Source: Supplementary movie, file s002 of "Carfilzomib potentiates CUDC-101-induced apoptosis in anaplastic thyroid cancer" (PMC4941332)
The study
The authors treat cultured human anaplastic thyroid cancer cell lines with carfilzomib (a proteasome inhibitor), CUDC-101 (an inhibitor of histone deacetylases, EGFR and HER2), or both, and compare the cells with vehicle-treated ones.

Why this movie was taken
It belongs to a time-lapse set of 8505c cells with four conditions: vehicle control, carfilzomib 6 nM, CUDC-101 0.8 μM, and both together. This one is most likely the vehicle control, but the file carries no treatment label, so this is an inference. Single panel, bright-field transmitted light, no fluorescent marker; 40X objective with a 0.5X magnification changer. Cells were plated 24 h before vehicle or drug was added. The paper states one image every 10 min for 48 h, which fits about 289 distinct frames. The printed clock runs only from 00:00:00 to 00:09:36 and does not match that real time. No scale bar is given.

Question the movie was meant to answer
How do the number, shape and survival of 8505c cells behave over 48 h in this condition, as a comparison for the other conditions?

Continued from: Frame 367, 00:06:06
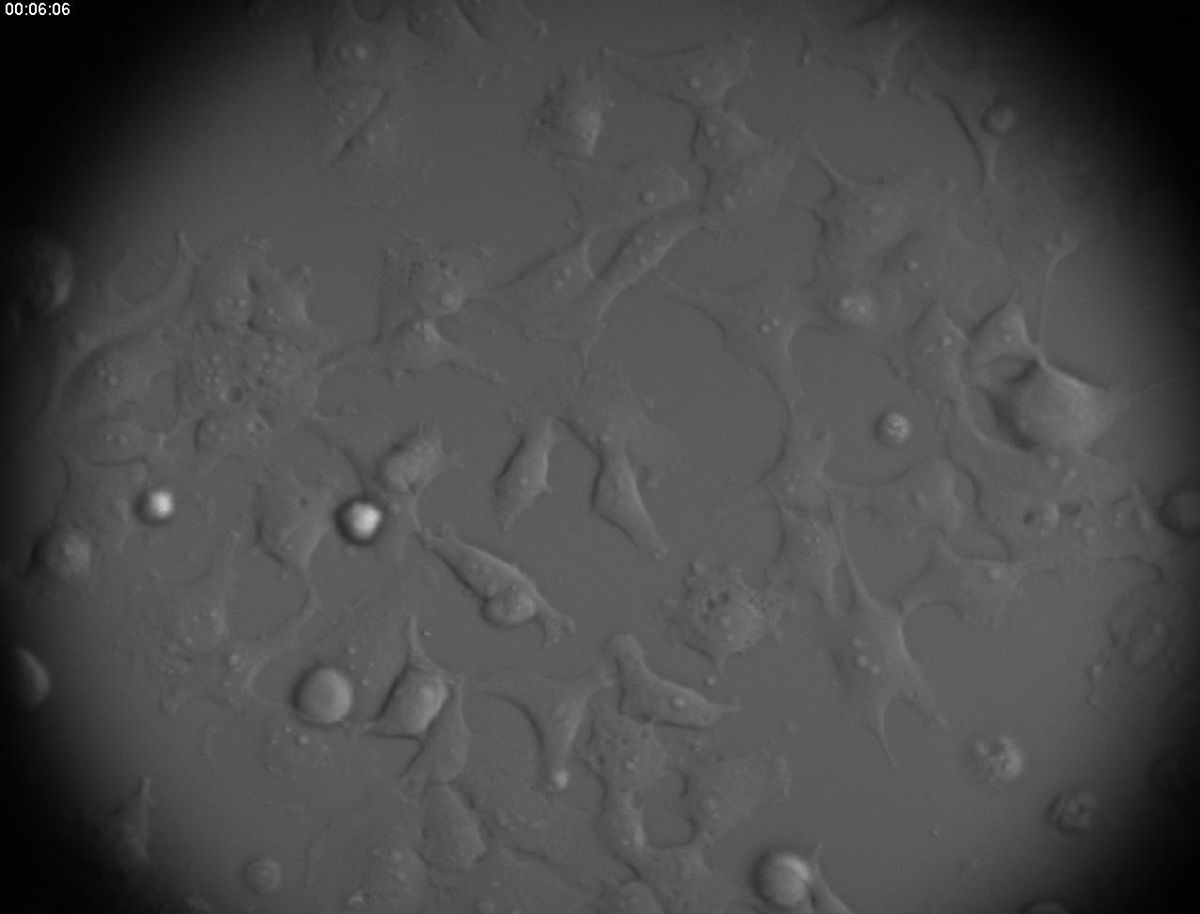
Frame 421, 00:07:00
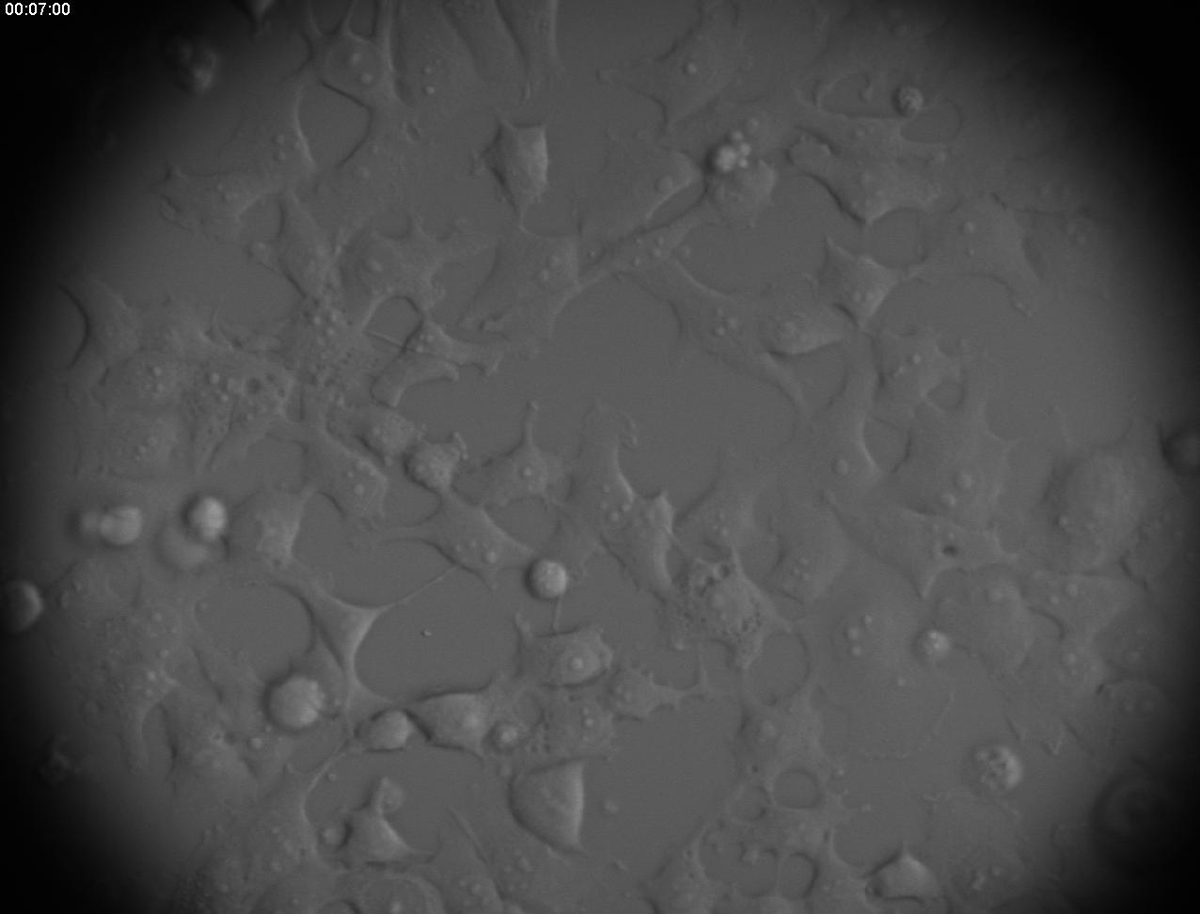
The culture keeps dividing, crawling and spreading while a few cells drop out. Over about 270 minutes on the scaled clock, a sphere at the left edge elongates and splits after about an hour, and its daughters soon flatten. Above the granular left-hand patch, a cell draws into a lens with a plate-like band, cleaves within about 40 minutes and respreads 20 minutes later. This is as brisk as the earliest divisions, so mitosis no longer seems delayed there. The broad vacuolated outline resolves into separate granular cells, so its blebbing exit probably yielded daughters.

Adherent cells bridge more of the bare substrate, through spreading and migration as well as division. An upper-centre cell rounds up within about 90 minutes, then gives way to a cluster of small spheres that persists above a flatter cell. Apoptotic fragmentation is likely, though uneven mitotic exit remains possible.

The round body on the left-cluster spindle separates as a sphere trailing a thin thread, so the two were probably overlapping cells. The angular cell beside the long-lived sphere crawls away, and a neighbour ends stretched between thin attachments. That sphere stays undivided and only now turns knobbly. The far-right dome loses its tail and broadens, so its contraction was reversible.

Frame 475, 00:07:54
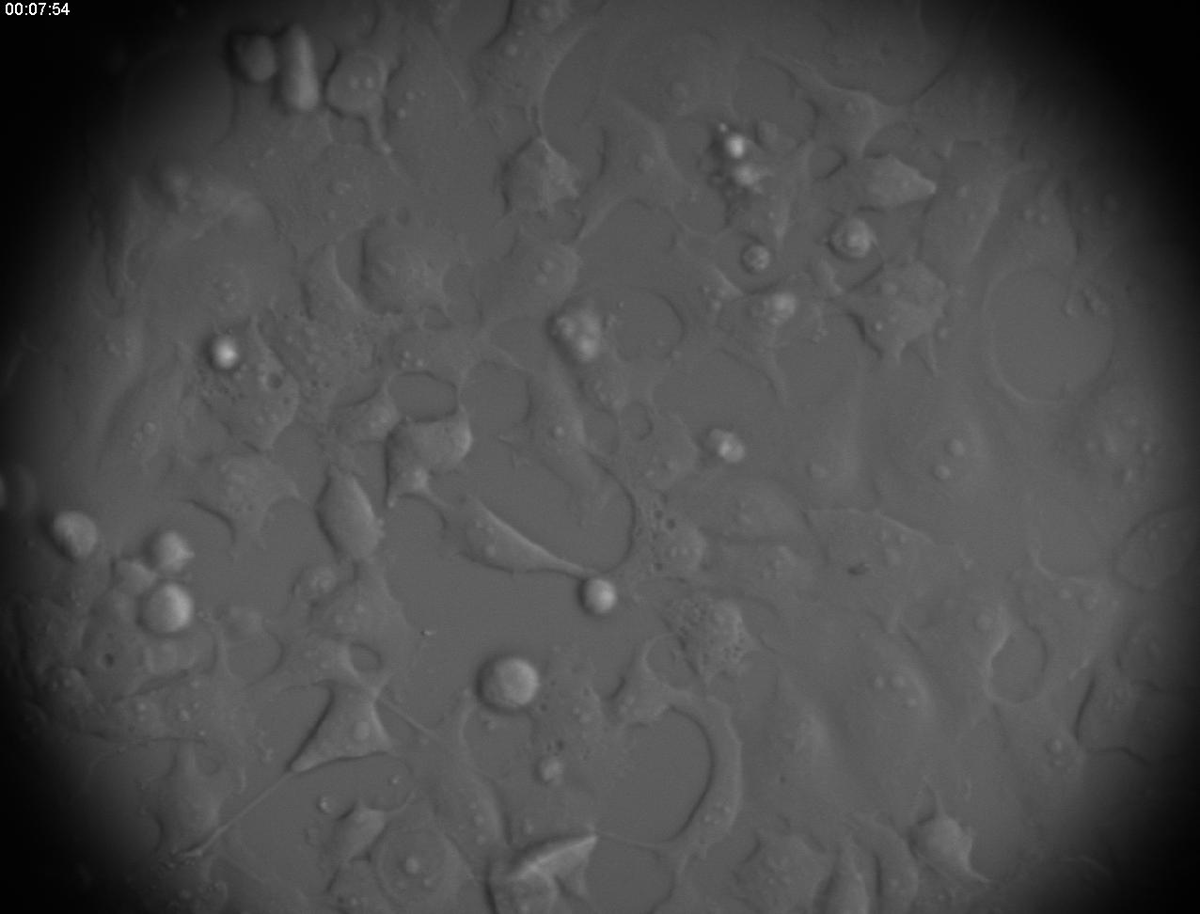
Division now outpaces visible cell loss. Over about 270 minutes on the scaled clock, at least three cells divide convincingly. An angular lower-centre cell draws in with a plate-like band and cleaves within about 20 minutes. The granular, vacuolated central cell becomes a sphere within an hour, gives two joined bodies by about 100 minutes and respreads as two granular cells, both apparently inheriting vesicles. A flat cell nearer the left cluster rounds, splits within about 30 minutes and flattens by 40 minutes after that. Its left-hand neighbour also rounds but blebs into lobes whose daughters cannot be counted, and a left-cluster sphere turns knobbly and flattens.

In the upper-centre group, the flatter cell under the small bright spheres rounds, then breaks into granules without respreading. That strengthens apoptosis over uneven mitotic exit there.

Round cells gather and shift position over the crowded left-hand patch, perhaps because adhesion is weak. The thread-trailing sphere stays whole throughout, too long for ordinary mitosis. A lower-left cell rounds and respreads with a long tail, undivided, so it only loosened its adhesions. Another lower-centre cell becomes a large sphere within the last 45 minutes and may be entering mitosis.

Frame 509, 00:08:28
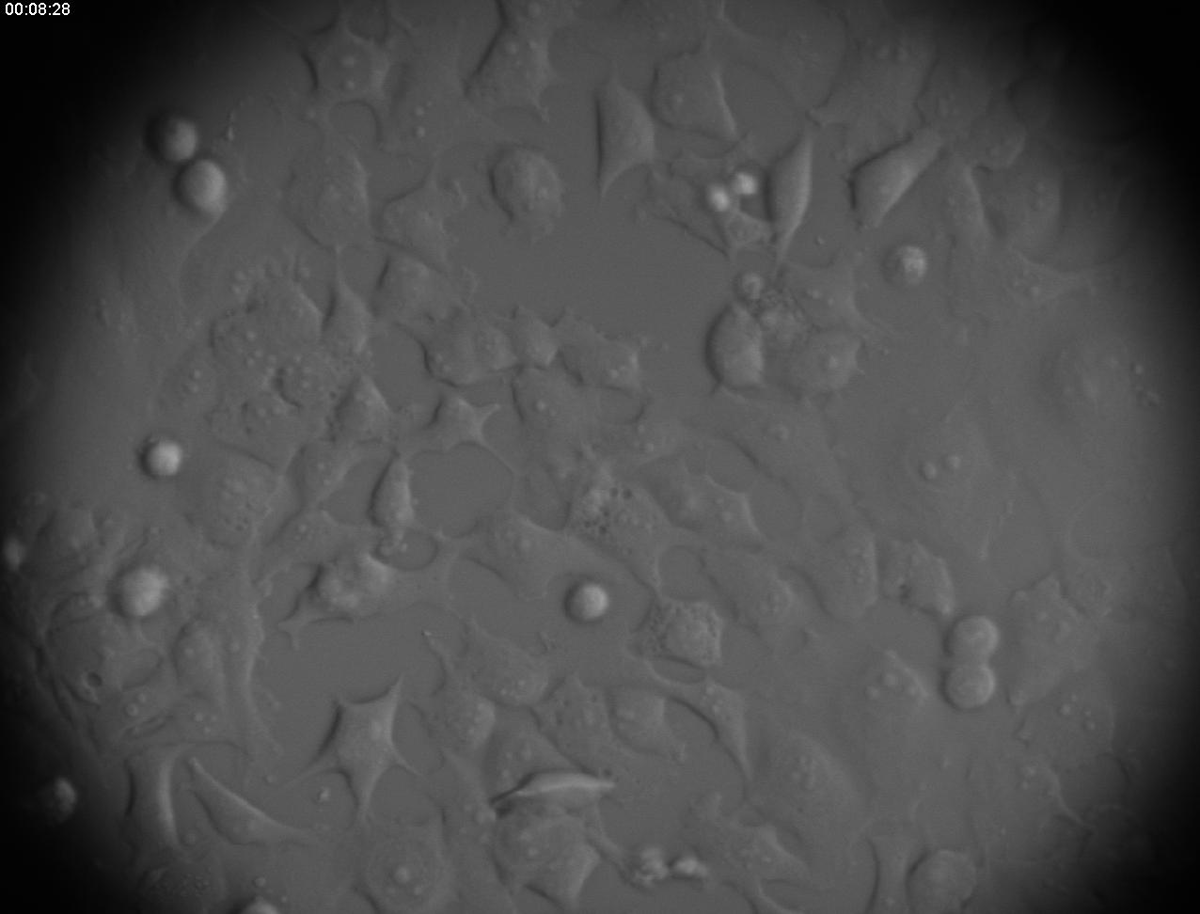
The culture enters a burst of cell division, so cycling persists late in the movie despite crowding. Over about 170 minutes on the scaled clock, the suspected mitotic sphere at the lower centre gives way to two respreading bodies within 30 minutes, supporting the earlier mitotic reading. Above the granular left-hand patch, a flat cell rounds through a lens shape and becomes two flattening cells by about 85 minutes. Another sphere nearby splits and its daughters regain ruffled margins within an hour, while upper-right and lower-right cells also produce adjoining pairs. These are probably completed cleavages followed by renewed integrin adhesion.

Below the left cluster, one rounded cell instead takes nearly two hours to become dumbbell-shaped, then lobed and flatter, suggesting delayed mitotic exit with uncertain separation.

The once thread-trailing sphere and the upper-left pair stay rounded and undivided, so weak attachment or arrest remains possible. Small bright spheres persist in the upper-centre group, consistent with apoptotic remains, while surrounding cells withdraw and reopen bare substrate.

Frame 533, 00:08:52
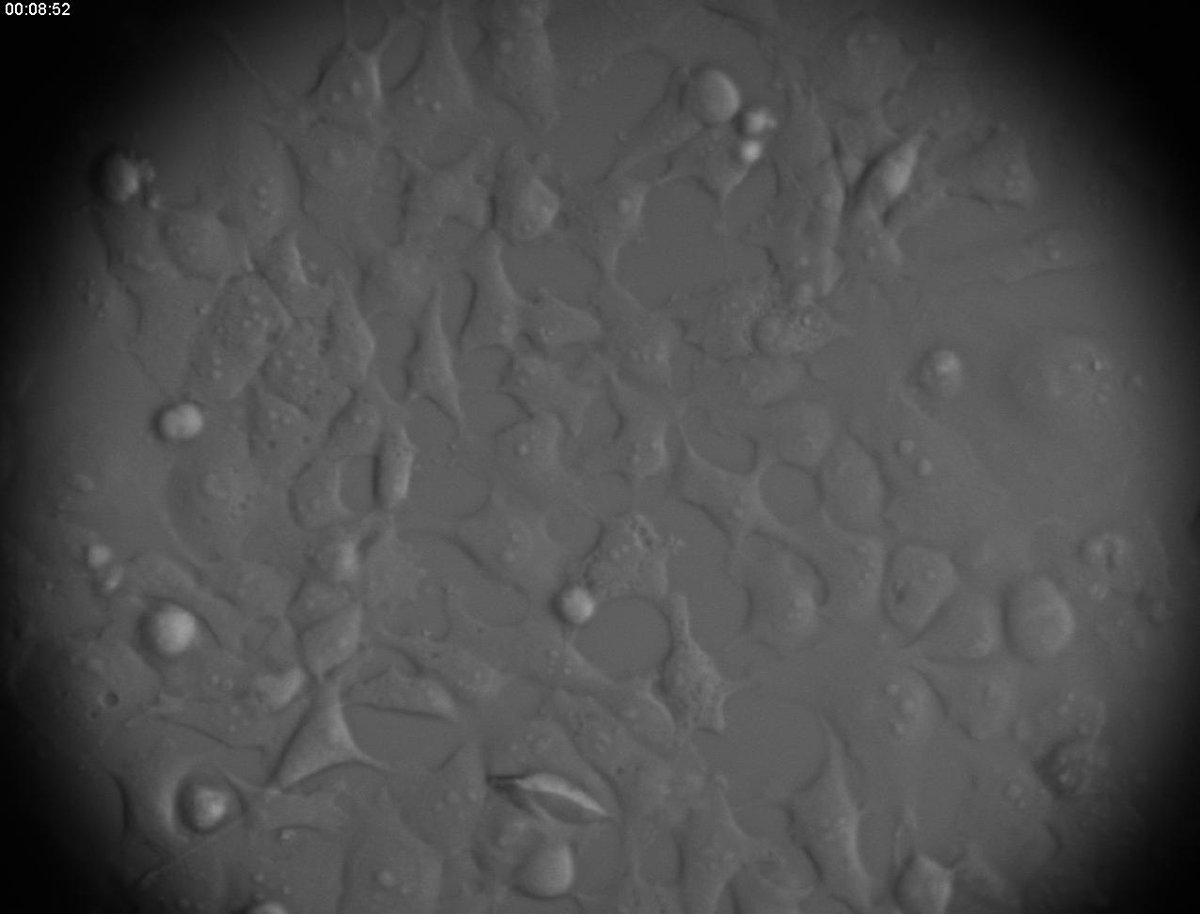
The burst of division continues for the first 40 minutes of this roughly two-hour interval on the scaled clock, then respreading and crawling take over. Two cells flanking the small bright apoptotic-looking bodies become spheres within 20 minutes and split nearly together by 40. Their daughters flatten soon after, so debris next to them does not stop mitosis. The lower-right pair also respreads as two flat cells, confirming that division.

One of the upper-left spheres flattens undivided, favouring reversible detachment over arrest. Its partner stays round and becomes knobbly, so injury or attempted spreading is possible. The lower-central sphere remains whole.

Cells extend across the gap below the upper-centre group, turning it into smaller openings. The star-shaped cell at lower left narrows to a spindle, then broadens into a triangle touching a neighbour, probably as new adhesions redirect contractile pull. Late on, cells at the upper centre, far right and bottom round up; these may be entering mitosis.

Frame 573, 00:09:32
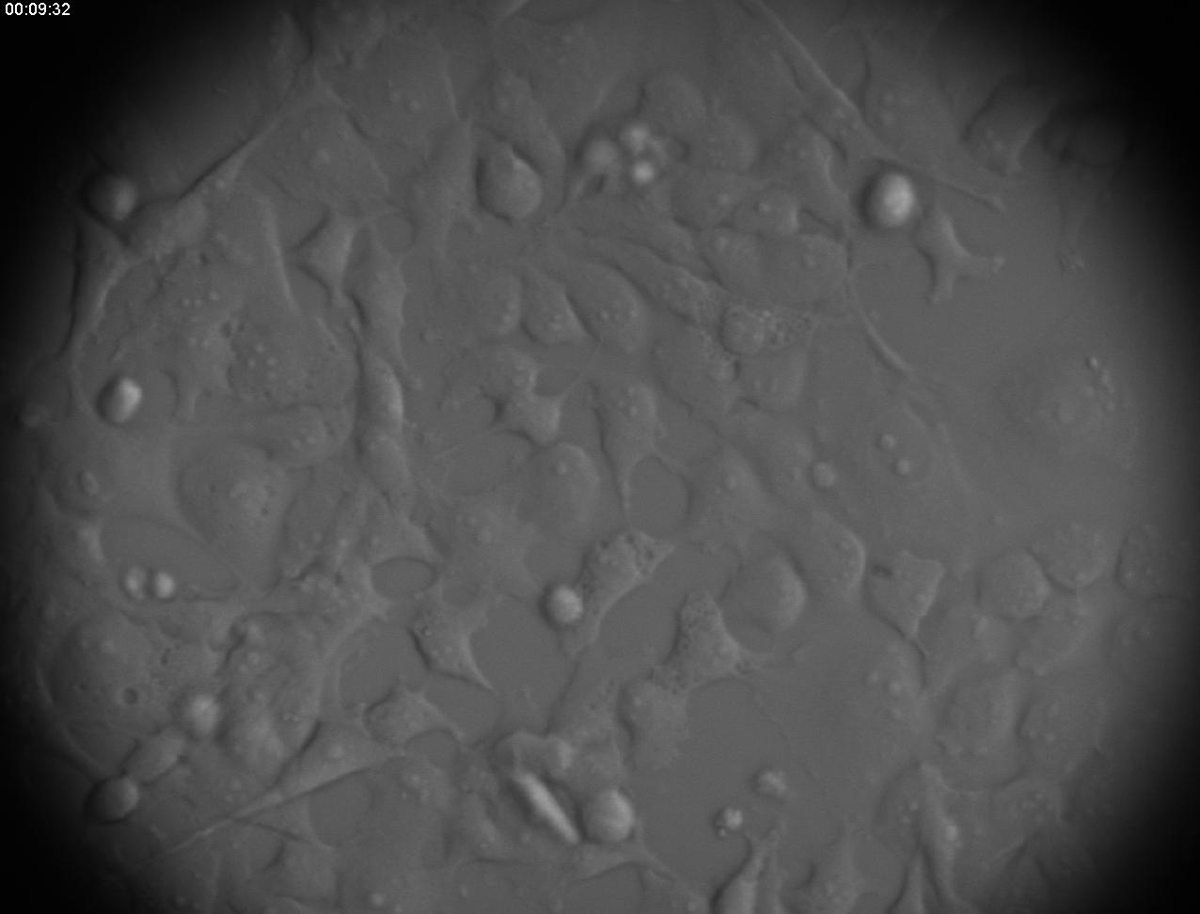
Mitotic exit continues almost to the end of filming. Over about 200 minutes on the scaled clock, a cell at the lower right pulls in its corners, becomes a large sphere, cleaves within about 30 minutes and respreads as two cells, a convincing division. The upper-centre sphere disappears within 35 minutes, leaving flatter cells beside the bright remains, and adjoining cells replace the far-right sphere. Both suggest division; the bottom sphere becomes lobed equally fast, but its daughters cannot be followed.

Two newer upper cells, one central and one to the right, round within about 65 minutes yet remain undivided over two hours later. Mitotic delay or weak attachment fits better than normal mitosis. The knobbly upper-left sphere smooths without cleaving.

In the left-hand patch, thick bodies form an arched ridge, then flatten into the sheet within about 165 minutes, probably as overlapping cells regain adhesion. The triangular cell below elongates into a long-tailed spindle, undivided, while the granular cell beside the lower-central sphere narrows.

The once-sparse culture now covers most of the substrate, with scattered death but no collapse. That rules out strong killing in this field, but it does not identify the treatment.

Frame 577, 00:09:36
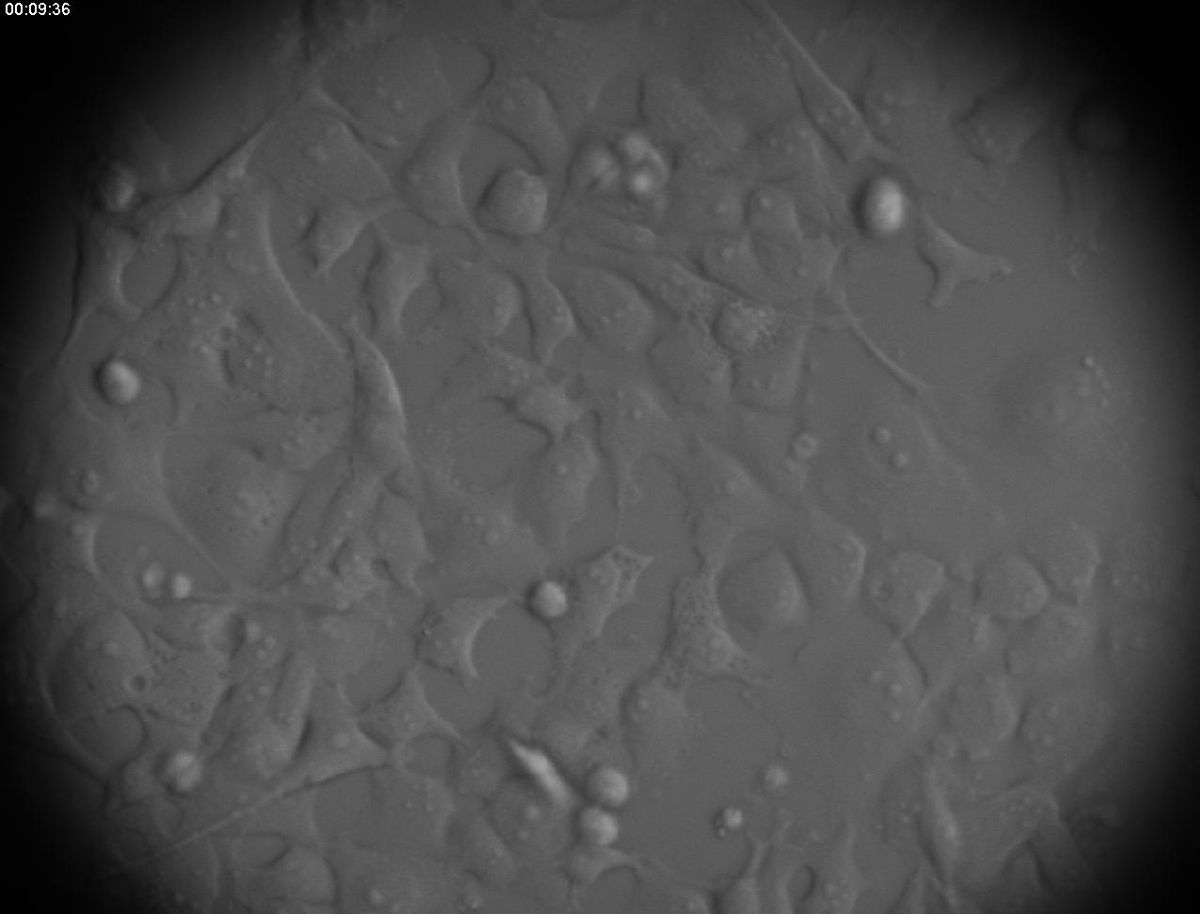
A late division probably occurs at the bottom in this final 20 minutes or so on the scaled clock. The large sphere beside the bright, narrow body stays whole until shortly before the end, then two smaller, nearly equal spheres lie side by side. Abrupt cleavage by an actomyosin ring fits best, although the rounded neighbour could have moved in, and respreading falls beyond the movie.

The two newer upper spheres remain undivided; one turns angular and the other slightly oval without a furrow, so delay or weak attachment still fits. In the left-hand patch, the thick column resolves into an upper cell and a tapered spindle as they pull apart. Nearby, spreading margins close a small oval gap, while another cell contracts into a crescent between its adhesions.

The movie thus ends with a crowded, still motile and probably dividing population, with scattered death. Such an ending suits an untreated culture or one that has recovered from a mild single drug; a companion movie of the set ends denser still, so the vehicle reading is not secure.

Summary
These 8505c cells attach, crawl, detach and divide as loosely connected individuals. Actin probably drives their ruffled margins, myosin shortens their tails, and adhesion turnover lets them round and respread. At the start (clock 00:00:00) they are sparse. Divisions begin within the first frames and continue to about 00:01:50 (roughly 9 h on the scaled 48 h), mostly taking 25–40 minutes from rounding to splitting. Few follow until about 00:03:24 (17 h), while many cells ball up and respread undivided. From then to about 00:05:30 (27 h) most cells that round for division stay round for 1–2.5 h, then exit by violent elongation and blebbing. From about 00:06:40 (33 h) division is again mostly brisk, often 20–50 minutes, and it continues to the end. An upper-centre cell meanwhile breaks into bright spheres, probably by apoptosis. The movie ends (00:09:36) with a crowded, motile sheet, scattered round cells and probably one last division. All 577 images differ, so 48 h implies one every 5 min; at the stated 10 min these times would double.

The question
Cell number rises, but late. Cells cover about half of the central field from the start until about 00:04:00 (20 h), then spread to roughly 80–90% by the end. Visible divisions contribute; migration and flattening could too, and overlap prevents an exact count. Shape shifts from isolated ruffled or rounded cells to flat, polygonal or spindle cells in contact. Most cells appear to survive; death is scattered, and viability was not measured.

The vehicle label is doubtful. Companion movie s001 starts somewhat denser, rises from about 55% to over 80% cover by 00:04:00 and becomes confluent. In s003 the cells turn spindly amid debris, and in s004 nearly all round up and are lost. Vehicle for s001, one drug each for s002 and s003 and both drugs for s004 fits best. This movie is therefore more likely a single drug, perhaps carfilzomib, with delayed growth and late recovery. Files are unlabelled and each is one field, so this remains an inference.

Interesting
Mitosis lengthens and then recovers. About ten cells between 00:02:50 and 00:05:30 stay round for 13–31 frames before exit, against mostly 4–8 frames at the start and 4–10 after 00:06:40; four cells in s001 at a comparable time took 8–12. Proteasome inhibition holds human cells in metaphase in other work (PMC3149067), so a partial block that wears off would fit. Confidence is moderate in the delay, low in the cause. Labelled files, many fields and a cyclin B reporter would test it.

After blebbing exits, daughters often flatten inside one outline, as if cytokinesis had failed. Yet in the upper-left cell (exit near 00:03:54), the upper-centre cell (near 00:03:24) and the isolated upper-left cell (near 00:04:44), a border later appears between two nucleated halves, hours after exit. Late separation or overlap fits better than lasting furrow regression. Confidence is fairly high for these three; a membrane or midbody marker with fluorescent histone would show how.

Other cells stay round for hours without cleaving, and some respread whole, such as the central sphere around 00:02:22–00:02:54. Rounding alone therefore overcounts mitosis; weak adhesion is a likely but unproven cause. Histone imaging would separate arrested mitosis from interphase, and a fibronectin or collagen coating would test adhesion.

